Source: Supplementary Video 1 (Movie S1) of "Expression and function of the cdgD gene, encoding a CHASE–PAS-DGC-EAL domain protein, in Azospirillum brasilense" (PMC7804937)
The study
The authors study cdgD in the plant-root-associated soil bacterium Azospirillum brasilense. The gene encodes a protein with domains predicted to make and to degrade the second messenger cyclic-di-GMP. They compare the wild type, a cdgD insertion mutant (12-A), a complemented mutant (C-56A) and an empty-vector control (C-40A) for motility, biofilm formation and wheat root colonization.

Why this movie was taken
It is the wild-type (strain Sp245) member of a set of four movies, one per strain, of cells under free-swimming conditions in broth. It is a single grey-scale panel, apparently transmitted light, with no fluorescent marker or colour. The frames carry no label, clock or scale bar; the frame interval, magnification, exact medium and culture age are not given for this movie. The strain is identified from the file order and the supplementary legend.

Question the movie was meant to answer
How do wild-type cells move and behave in liquid, over time and relative to one another, as a reference for the other strains?

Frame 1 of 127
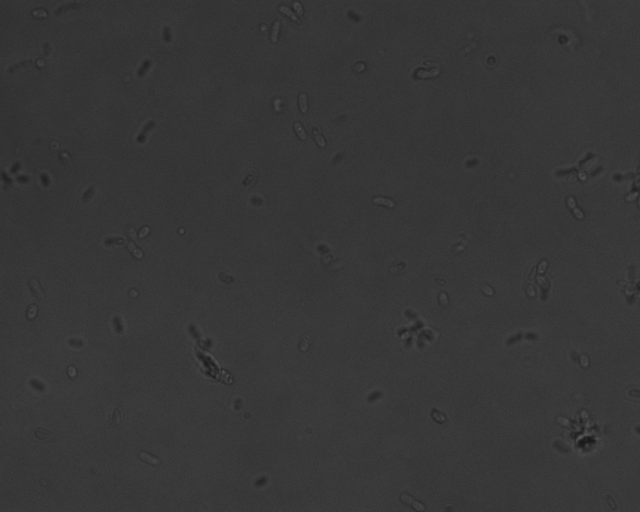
Azospirillum brasilense Sp245 is suspended in broth here mostly as single, plump rods, with several end-to-end pairs that are probably dividing or newly divided and a few star-like groups of cells. Cells lie both in and out of the focal plane, so the refocused light makes some look pale with a dark rim and others dark and blurred; this difference reflects depth, not two cell types. Round profiles may be rods seen end-on.

In liquid, this species is known to swim with a single polar flagellum, a rotary motor driven by ion flow across the membrane. Switches in rotation direction reorient the cell, and chemotaxis signalling biases those switches toward favourable nutrients and oxygen. In bacteria generally, high cyclic-di-GMP slows or stops flagella and favours adhesion and matrix production, while low levels favour swimming. CdgD carries both a predicted synthesis and a predicted degradation domain, so its net effect has to be tested by comparing strains; this wild type sets the reference.

The population is therefore mainly dispersed, with a minority aggregated. In the clusters, cells radiate from a shared core, suggesting adhesion through poles or matrix. A single frame cannot show who is swimming, drifting or attached; the following frames must decide that.

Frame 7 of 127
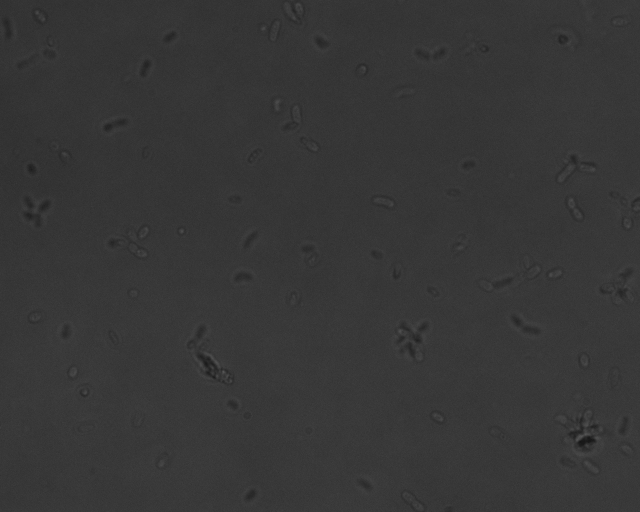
The wild-type population splits into cells that stay put and cells that move, and flagella probably drive much of the movement. Several rods, including the constricted pair on the right and the long single rod near the centre, hold position and angle, probably stuck to the glass. Because they stay still, stage drift cannot explain the motion around them. Many single cells vanish or appear between frames, consistent with fast swimming through the focal plane, so most of them cannot be followed.

The out-of-focus bent pair below the loose group on the right turns clockwise through just over half a circle, in steps of about 37° per frame, while its middle circles a point less than half a cell length away. Brownian rotation would wander back and forth, so a working flagellum is the likelier source of torque, and a fixed centre would fit a pair tethered to the glass by a flagellum. The frame interval is unknown, so the rate per second is too.

The small cluster at the left edge moves inward while turning, and the central star reorients almost in place. Clustered cells may still have active flagella whose thrusts partly cancel, but passive tumbling remains possible. The loose group opens out beside a nearly stationary single cell; attachment is unproven.

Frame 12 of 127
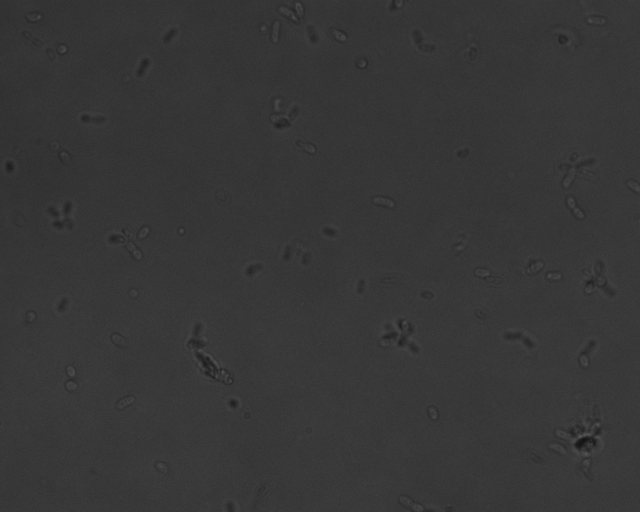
The wild-type cells keep moving in several independent ways, and contact between cells now looks like part of the behaviour. The bent pair turns clockwise through roughly another half circle, with no reversal I can see, and its middle keeps circling the same point. This strengthens the case for flagellar torque on a tethered pair over Brownian rotation. The left-edge cluster travels inward and turns, while a nearby pair and a single cell move the opposite way. Most other out-of-focus cells that can be followed also slip slowly that way, so a weak current may carry them; the cluster travels against it and probably propels itself.

Right of the turning pair, a rod appears beside the small stationary cell, meets one end of it, and stays there while its angle swings. That suggests pole-first adhesion with a flexible joint, perhaps through surface polymers or the flagellum, although overlap at different depths could mimic contact. Cells around the dark-cored aggregate also shift while its core stays put, consistent with loose or temporary attachment. Whether cyclic-di-GMP controls these contacts cannot be read from this strain alone.

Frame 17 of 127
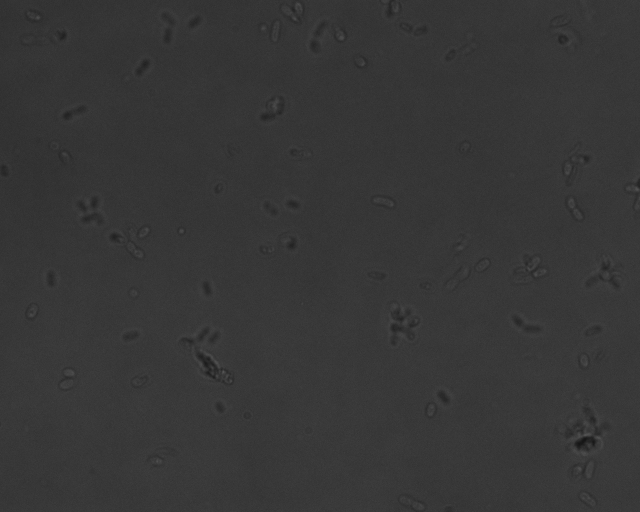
Wild-type contacts look reversible here. The rod that had swung against the small stationary cell, right of the turning pair, backs away and ends about a cell length clear while its former partner stays put. This weakens my earlier case for adhesion: the contact was either a brief tether or overlap at different depths.

Nearby, the loose group draws into a compact, radiating cluster, perhaps by sticky contact, although a tumbling clump can also look tighter in projection. At the elongated aggregate, a second rod appears beside the protruding cell and remains, while the core does not move; it may have joined or swung into focus. Cells around the dark-cored aggregate regroup too, so the edges exchange or reorient cells more readily than the cores.

The bent pair makes just over another half-turn clockwise, again without visible reversal, further supporting sustained flagellar torque. The left cluster keeps travelling inward and turning as the dark pair above it shifts the opposite way, which argues against one uniform flow.

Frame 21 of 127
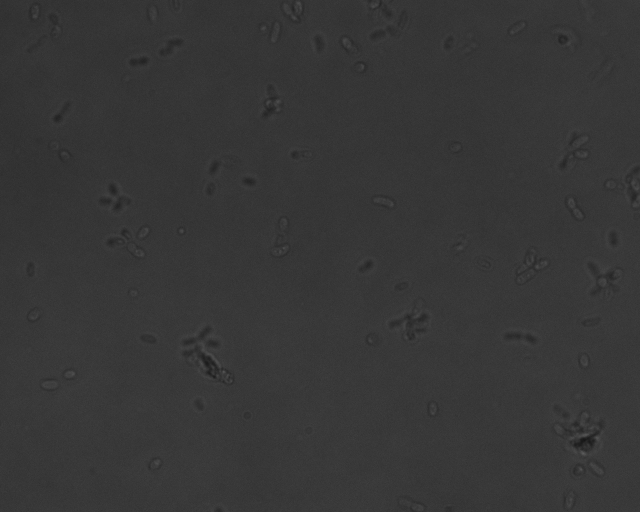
Wild-type swimming can be followed directly here. A long rod or end-to-end pair, starting between the central star and the loose group, appears to travel up and right along its own axis. It covers three to four cell lengths per frame in a nearly straight line and turns from pale to dark as it changes depth, while neighbouring cells barely move. Flow would carry those too, so this is probably a flagellum-driven run without a reorientation. It is several times faster than the travelling left cluster, which suits one body pushing along its axis rather than a clump whose thrusts partly cancel.

The bent pair instead turns just under half a turn clockwise, still circling the same point, so tethering to the glass by a flagellum is likelier than a free pair with a skewed one.

Contacts still change. A rod appears to approach the elongated aggregate from the left and ends beside it, suggesting recruitment, though attachment is unproven. In the lower-left pair, one cell slides away while its partner stays put. Cells in the loose group swing relative to one another, implying flexible links.

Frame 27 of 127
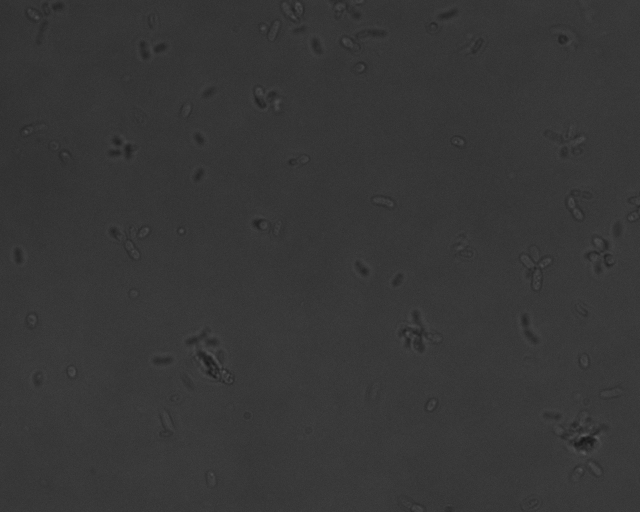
Wild-type cells in contact pivot about their ends here, which fits pole-first, flexible adhesion. A rod approaches the stationary constricted pair from its right, reaches the pair's upper pole and stays beside it through several changes of angle while the pair holds still. A short tether, perhaps surface polymer or flagellum, would allow this swinging, although the earlier rod that backed away shows that such contacts need not last.

In the loose group, the long lower cell and an upper cell both swing anticlockwise around a shared hub while the right-hand cell hardly moves. The group opens into a petal-like star, so its cells probably meet at their poles rather than being locked in a stiff matrix.

The bent pair makes about two-thirds of a turn clockwise around its fixed point, still without visible reversal. The left cluster now moves mainly toward the top of the field, while fixed cells stay put. Swimming by attached members could propel it, but local flow remains possible.

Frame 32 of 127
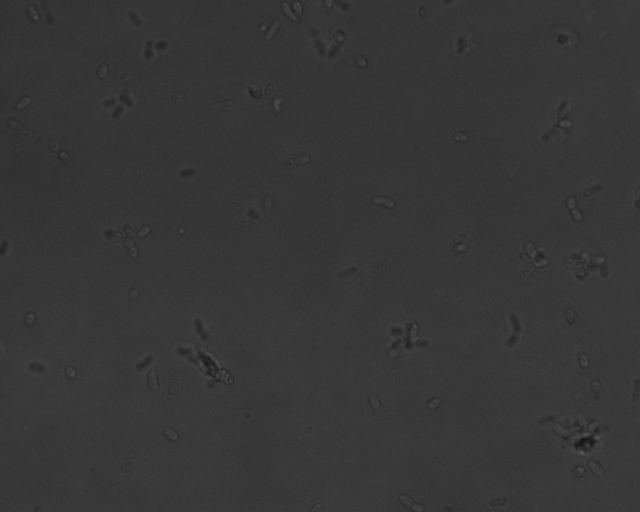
Wild-type cells joined in a cluster now turn almost as one body. The central star keeps its place while its blurred upper arm and its sharper right-hand arm both swing clockwise, by at least a quarter turn. Arms moving together this way suggest a firmer hub than in the petal-like loose group, and steady turning hints that unbalanced flagellar thrusts produce a net torque, although passive rotation is not excluded.

The bent pair makes just over another half-turn clockwise without reversing. The left cluster keeps moving steadily toward the top of the field while a dark pair above it barely shifts; this favours propulsion by the cluster's own flagella over a broad local flow, though flow can differ with depth.

At the constricted pair, the visiting rod stays within about a cell length of the upper pole throughout, changing angle and depth while the pair holds still. A slack tether would keep it there, although a rod that merely swims slowly could linger as long. In the loose group, arms leave and enter focus, so some apparent opening and closing is tumbling in depth.

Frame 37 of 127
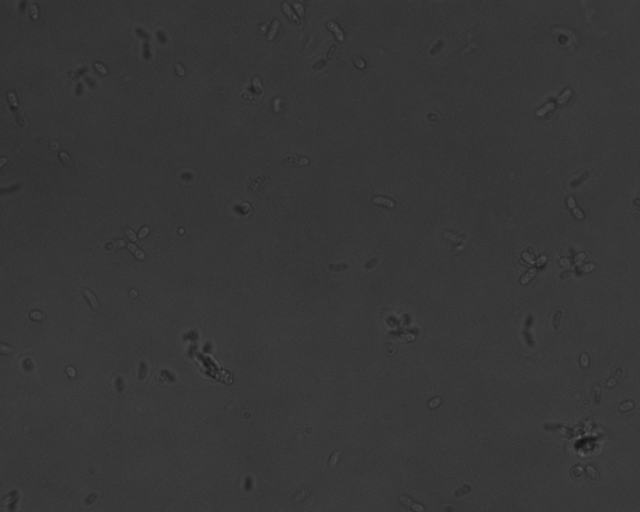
Wild-type cells keep meeting near their poles. The rod beside the stationary constricted pair steepens, comes close to the pair's upper pole and ends slightly apart, while a pale second rod briefly lies on the other side of that pole. A slack link, perhaps flagellum or surface polymer, fits the first rod's long stay, though passing at a different depth would explain the brief visitor. Farther up on the same side, a star of at least four cells tumbles: most arms leave focus until two in-focus cells appear first as a V and then as an almost straight, pole-to-pole line, so the apparent opening is probably rotation of a shared hub in depth.

In the four-cell star on the left, the lower and left cells swing slightly anticlockwise while the upper-right cell holds still, so that cell probably anchors the group to the glass.

The travelling left cluster veers from upward to mainly leftward. Above it, a third rod approaches the dark pair and ends close to both. The bent pair makes about another half-turn clockwise, still without visible reversal.

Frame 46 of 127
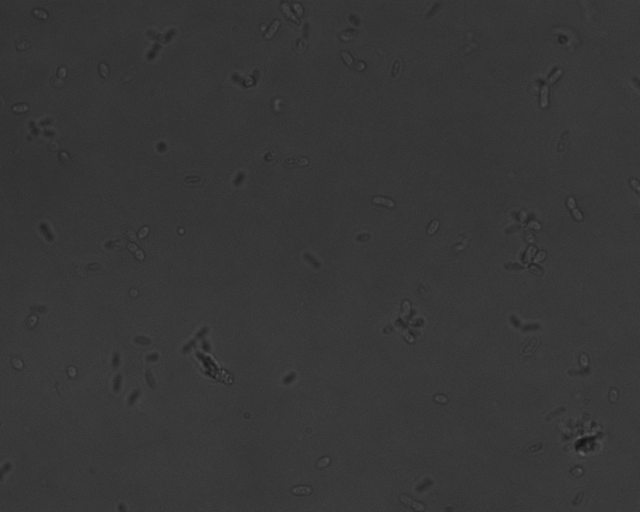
Wild-type clusters can travel and meet without obviously merging. The compact cluster beside the loose group moves in, overlaps its upper edge midway, then shifts to lie above it, while the loose group stays put, turning and reshaping. One blurred cell now lies between them, so a sticky bridge is possible, but so is passage at a different depth.

The left cluster bends its path again, from leftward to down-left, while the trio above it turns with little net travel. Unbalanced thrust from several flagella could produce this curve, though local flow is not excluded.

The bent pair makes about three-quarters of a turn clockwise, at roughly its earlier pace per frame, consistent with sustained motor torque. The star above the constricted pair shows two, three or at least four arms as it rolls, so its cells probably share one polar hub that tumbles in depth rather than a hinge that folds.

The rod near the constricted pair recedes steadily to several cell lengths away, weakening my slack-tether reading in favour of temporary contact or passing.

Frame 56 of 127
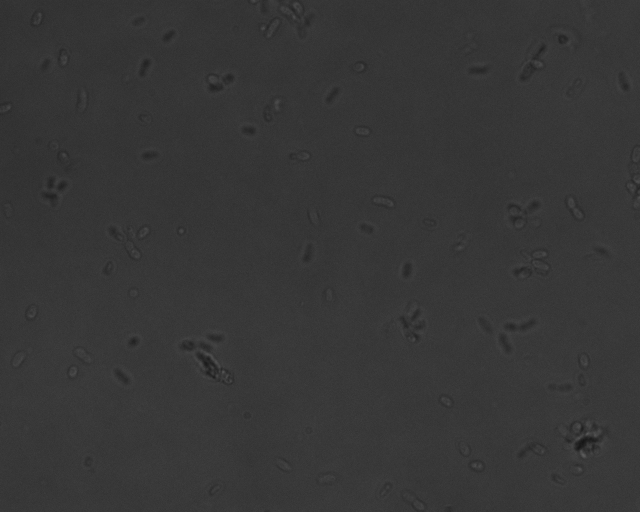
A wild-type cluster has now swum most of a loop. The left cluster curves from down-left through down to down-right, so with its earlier rightward, upward and leftward legs its path has bent anticlockwise almost full circle, at about 0.4 cell length per frame. The single cell beside it stays fixed and most drifting out-of-focus cells slip slowly leftward, so simple drift cannot explain this; unequal flagellar thrusts probably push the cluster off-centre, and a local swirl in the broth is a weaker alternative.

The bent pair makes about one more clockwise turn at its usual pace around the same fixed point, again without visible reversal. In the four-cell star, by contrast, the lower and left cells rock back and forth around the fixed cell, as Brownian motion on a flexible joint would produce.

The compact cluster and loose group are now separated by a clear gap, so the possible sticky bridge did not last. The trio near the top breaks up into separate rods, while the star near the top right keeps its arms around one hub as it rolls. Contacts thus differ in how long they last.

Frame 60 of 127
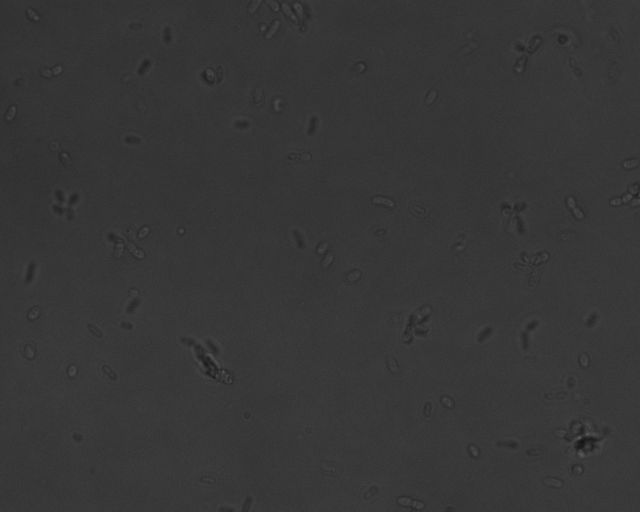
A wild-type cell leaves the loose group here, showing that some members are only lightly held. The upper of its two parallel right-hand cells moves off steadily, up and to the right, and blurs as it leaves focus, while the remaining cells stay around the shared hub and open into a cross. Self-propulsion is likely, although the cell may only have been lying alongside.

Elsewhere the hub holds: the star near the top right rolls from a near-line to several spread arms and then to three, so arms hidden in depth keep coming back to one polar joint. The compact cluster swings its blurred arms clockwise by about a quarter turn or more, suggesting net torque.

The bent pair turns clockwise by about a third of a turn. A separate rod beside it also turns clockwise and partly circles it. The pair may be stirring the broth, but a local swirl could carry both. The left cluster continues down-right along its loop.

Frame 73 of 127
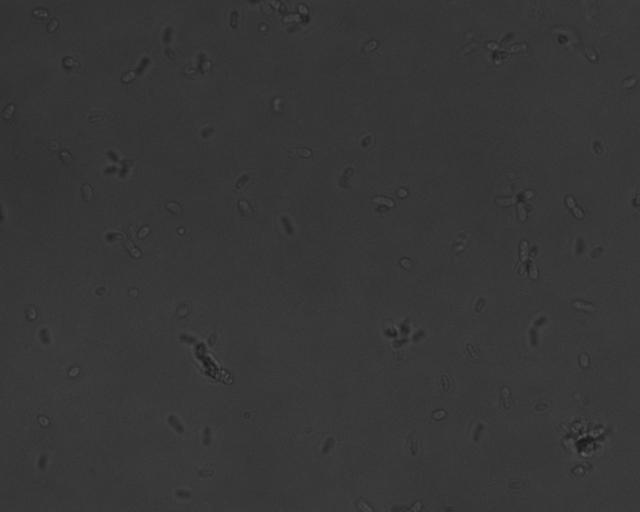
A passing wild-type rod appears to change how the bent pair is held. One frame into this interval a rod touches or overlaps the pair, then is gone. The pair afterwards keeps circling the same point clockwise, but its orbit widens from less than half a cell length to almost one, and its steps shorten from about 36° to 27° per frame. A fixed centre with a longer arm fits a flagellar tether that was pulled out or bent, while the motor kept turning one way.

The loose group beside it swings its two long, end-joined cells anticlockwise by about half a turn, so one local swirl is unlikely to drive both; each is more likely turned by its own flagella.

The left cluster runs rightward, then curves upward past the four-cell star without joining it. It has closed its anticlockwise loop and retraces its first lap to within a fraction of a cell, as a steady off-centre thrust would produce, though a standing swirl would also guide it.

Polar hubs persist through tumbling: the compact cluster rolls into a sharp three-armed star, and the group near the top right shifts leftward with at least four arms. The central star stays near its place.

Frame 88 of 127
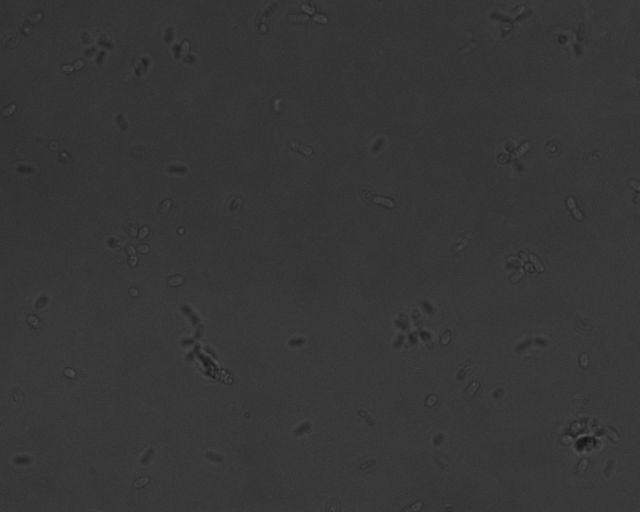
The left wild-type cluster swims on as a unit, probably pushed off-centre by unequal flagella. It runs almost straight upward for several body lengths, at first along its own earlier track, then overshoots it, slips past the rods near the top while changing shape, and turns left. The bend is again anticlockwise, but higher than before; a standing swirl would have turned it at the old place, so this favours self-propulsion. The fixed single cell beside its starting point has not followed.

The bent pair makes just over one clockwise turn on its widened circle, at the slower pace, without visible reversal, as sustained motor torque on a tether would produce. The loose group first swings its long axis anticlockwise to nearly horizontal, then tumbles into a star of about five cells. The compact cluster rolls upward away from it, so their earlier meeting left no lasting bond.

Around the elongated aggregate, rods fan out at the upper end while the core stays put. In the last frame a dark pair lies end to end with one of its short arms; whether it is attached cannot yet be judged.

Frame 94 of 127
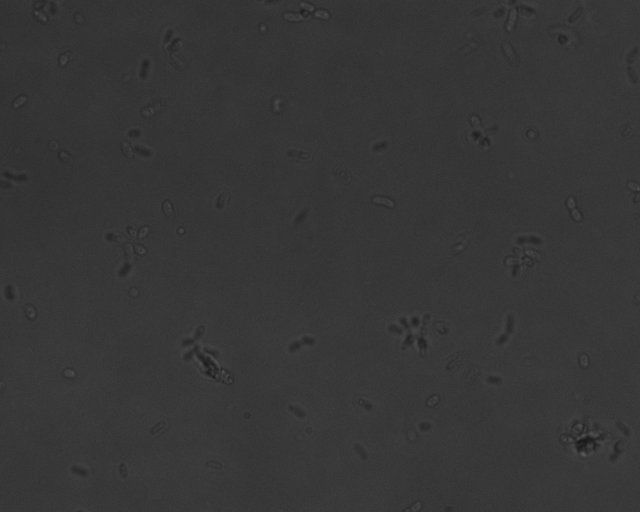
Wild-type cells shed passing neighbours here while their polar hubs hold. The pair lying against the elongated aggregate is gone one frame later, while the core and short arms remain, so it was probably a passing swimmer. Between the aggregate and the central star, a small dark rod gains a partner at its end and the two stay together as a bent pair; this looks like end-on meeting, although a foreshortened pair swinging into the plane would look similar. A blurred cell at the left end of the stationary rod above the central star lingers, then moves off up and left, while the rod stays put.

The central star opens into a rosette of about seven blurred arms, suggesting shared polar attachment, although tilting through focus would also reveal hidden cells. A dark pair appears above the loose group only in the last frame, so joining cannot be judged.

The left cluster continues up and left to the field's edge, and the compact cluster also travels up and left. The bent pair turns clockwise by about a third of a turn, a little slower still; its shift left is part of its circle around the same fixed point, so it still behaves as tethered.

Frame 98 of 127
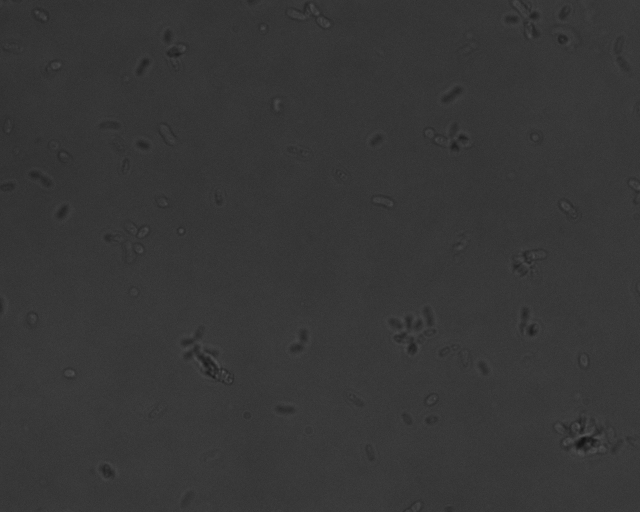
Wild-type cells show two kinds of rotation side by side, one sustained and one wavering. The bent pair turns clockwise by about a fifth of a turn on its circle, as steady motor torque would produce, until the last frame, when a dark end-on body lies against it; one of its own cells may have tipped, or another cell may have arrived. The blurred pair between the elongated aggregate and the central star turns anticlockwise, then swings back, which fits Brownian rocking, although a motor reversal is possible.

The dark pair above the loose group did not join: a similar pair lies clear of it one frame later and is then lost. The rod beside the central star instead stays close and apparently swings upward as an outer arm, perhaps a flexible polar link.

The constricted pair, motionless until now, abruptly shifts about half a cell length and looks much shorter, as if it has let go of the glass and tipped on end. The travelling left cluster has apparently left the field, while the compact cluster tumbles leftward.

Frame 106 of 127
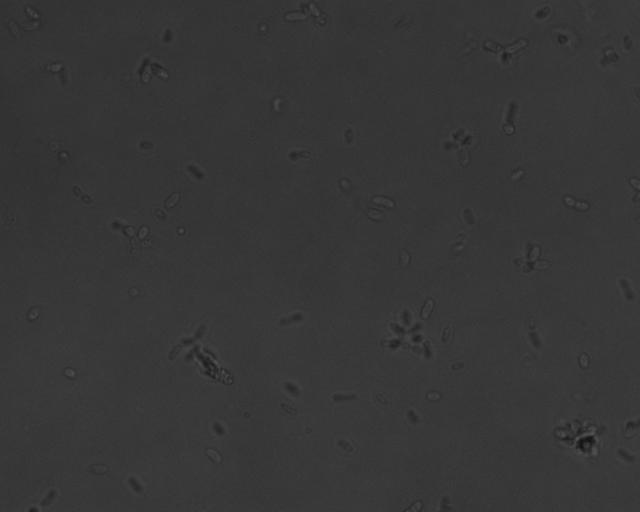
An encounter between wild-type pairs ends the long turning of the bent pair. Two two-celled bodies lie side by side where it was circling; one frame later a bent pair heads off up and left, while the other body stays at the edge of the old circle with one end faint, and only rocks. Either the tethered pair was knocked free and replaced, or the visitor left and the tethered pair was tipped and stalled; the frames cannot tell which.

In the loose group, a sharp cell sweeps anticlockwise from pointing down to pointing up, about half a turn, matching the group's earlier direction and supporting a net flagellar torque. The compact cluster's pale arm also swings anticlockwise, by about a quarter turn; tumbling in depth could explain this. Two dark rods pass it without staying.

Near the upper left, a small group of cells drifts up against a stationary blurred rod and overlaps it; recruitment or passage at another depth cannot be separated. The constricted pair swings its lower end, first clockwise and then anticlockwise to nearly horizontal. By the later frames its upper pole hardly moves, as if that pole is held.

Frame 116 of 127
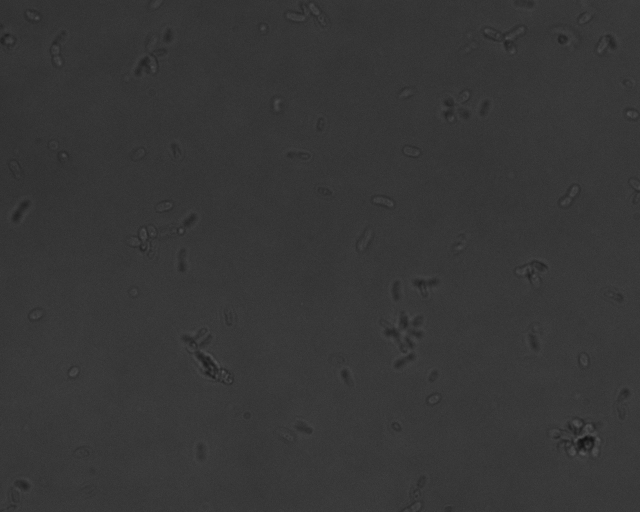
Wild-type contacts here include brief visits, lasting hubs and one clear polar pivot. The constricted pair swings anticlockwise from nearly horizontal to steep, by a bit more than an eighth of a turn, while its original upper pole stays in place. A cell held by one pole, perhaps through a short flagellar or polymer tether, would swing this way; the steadiness of the sweep hints at torque, though Brownian rotation is not excluded.

At the elongated aggregate, a rod apparently arrives from the right, lies against the upper end, then moves steadily off upward while the core stays put. The upper-left group keeps its cells together as it tumbles over the stationary rod, so the group itself is joined, but its hold on that rod is unproven.

The central star keeps its rosette. The rod I proposed as an outer arm now drifts off above it, so that link was temporary or absent. Another rod shifts from its lower right to below it and lingers; a loose tether is possible.

The body left at the bent pair's place stays upright and rocks instead of circling. The compact cluster climbs about two body lengths, faster than most drifting cells but the same way, so propulsion and current may both contribute.

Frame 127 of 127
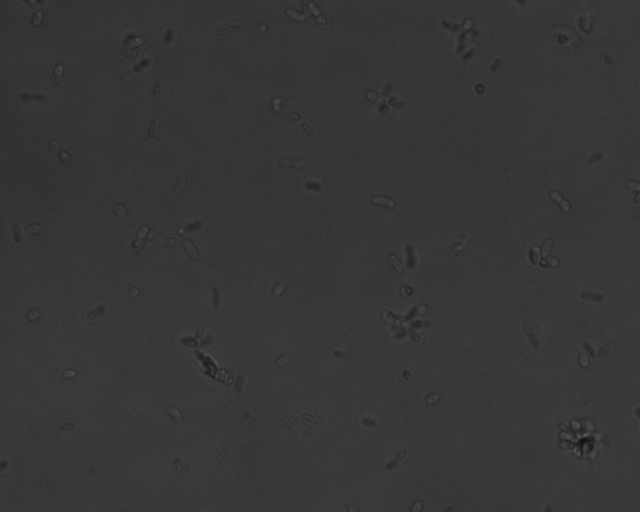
The wild-type population ends as it began: mobile cells and turning clusters among stationary cells and cores, with polar contacts that can hold or fail. The loose group again swings anticlockwise, by about a third of a turn, after a dark rod touches or overlaps it and is gone, consistent with lasting net flagellar torque. The constricted pair also keeps turning anticlockwise, by about another quarter turn, now nearer its middle as it slips slightly left, so the polar hold has loosened.

The compact cluster moves left about four body lengths and the hinged group about two. Most drifting out-of-focus cells slip the same way but several times more slowly than the compact cluster, so a weak current may add to propulsion; the aggregate cores and the single rod between them stay put.

The upper-left group slides clear of the dark rod, which has not moved, so they were never firmly joined. Conversely, a V-shaped pair approaches the small fixed cell near the right edge and ends beside it; adhesion cannot be judged.

The body at the bent pair's old place rocks without circling, so no motor visibly turns it. These behaviours are the reference; CdgD's role needs the mutant comparison.

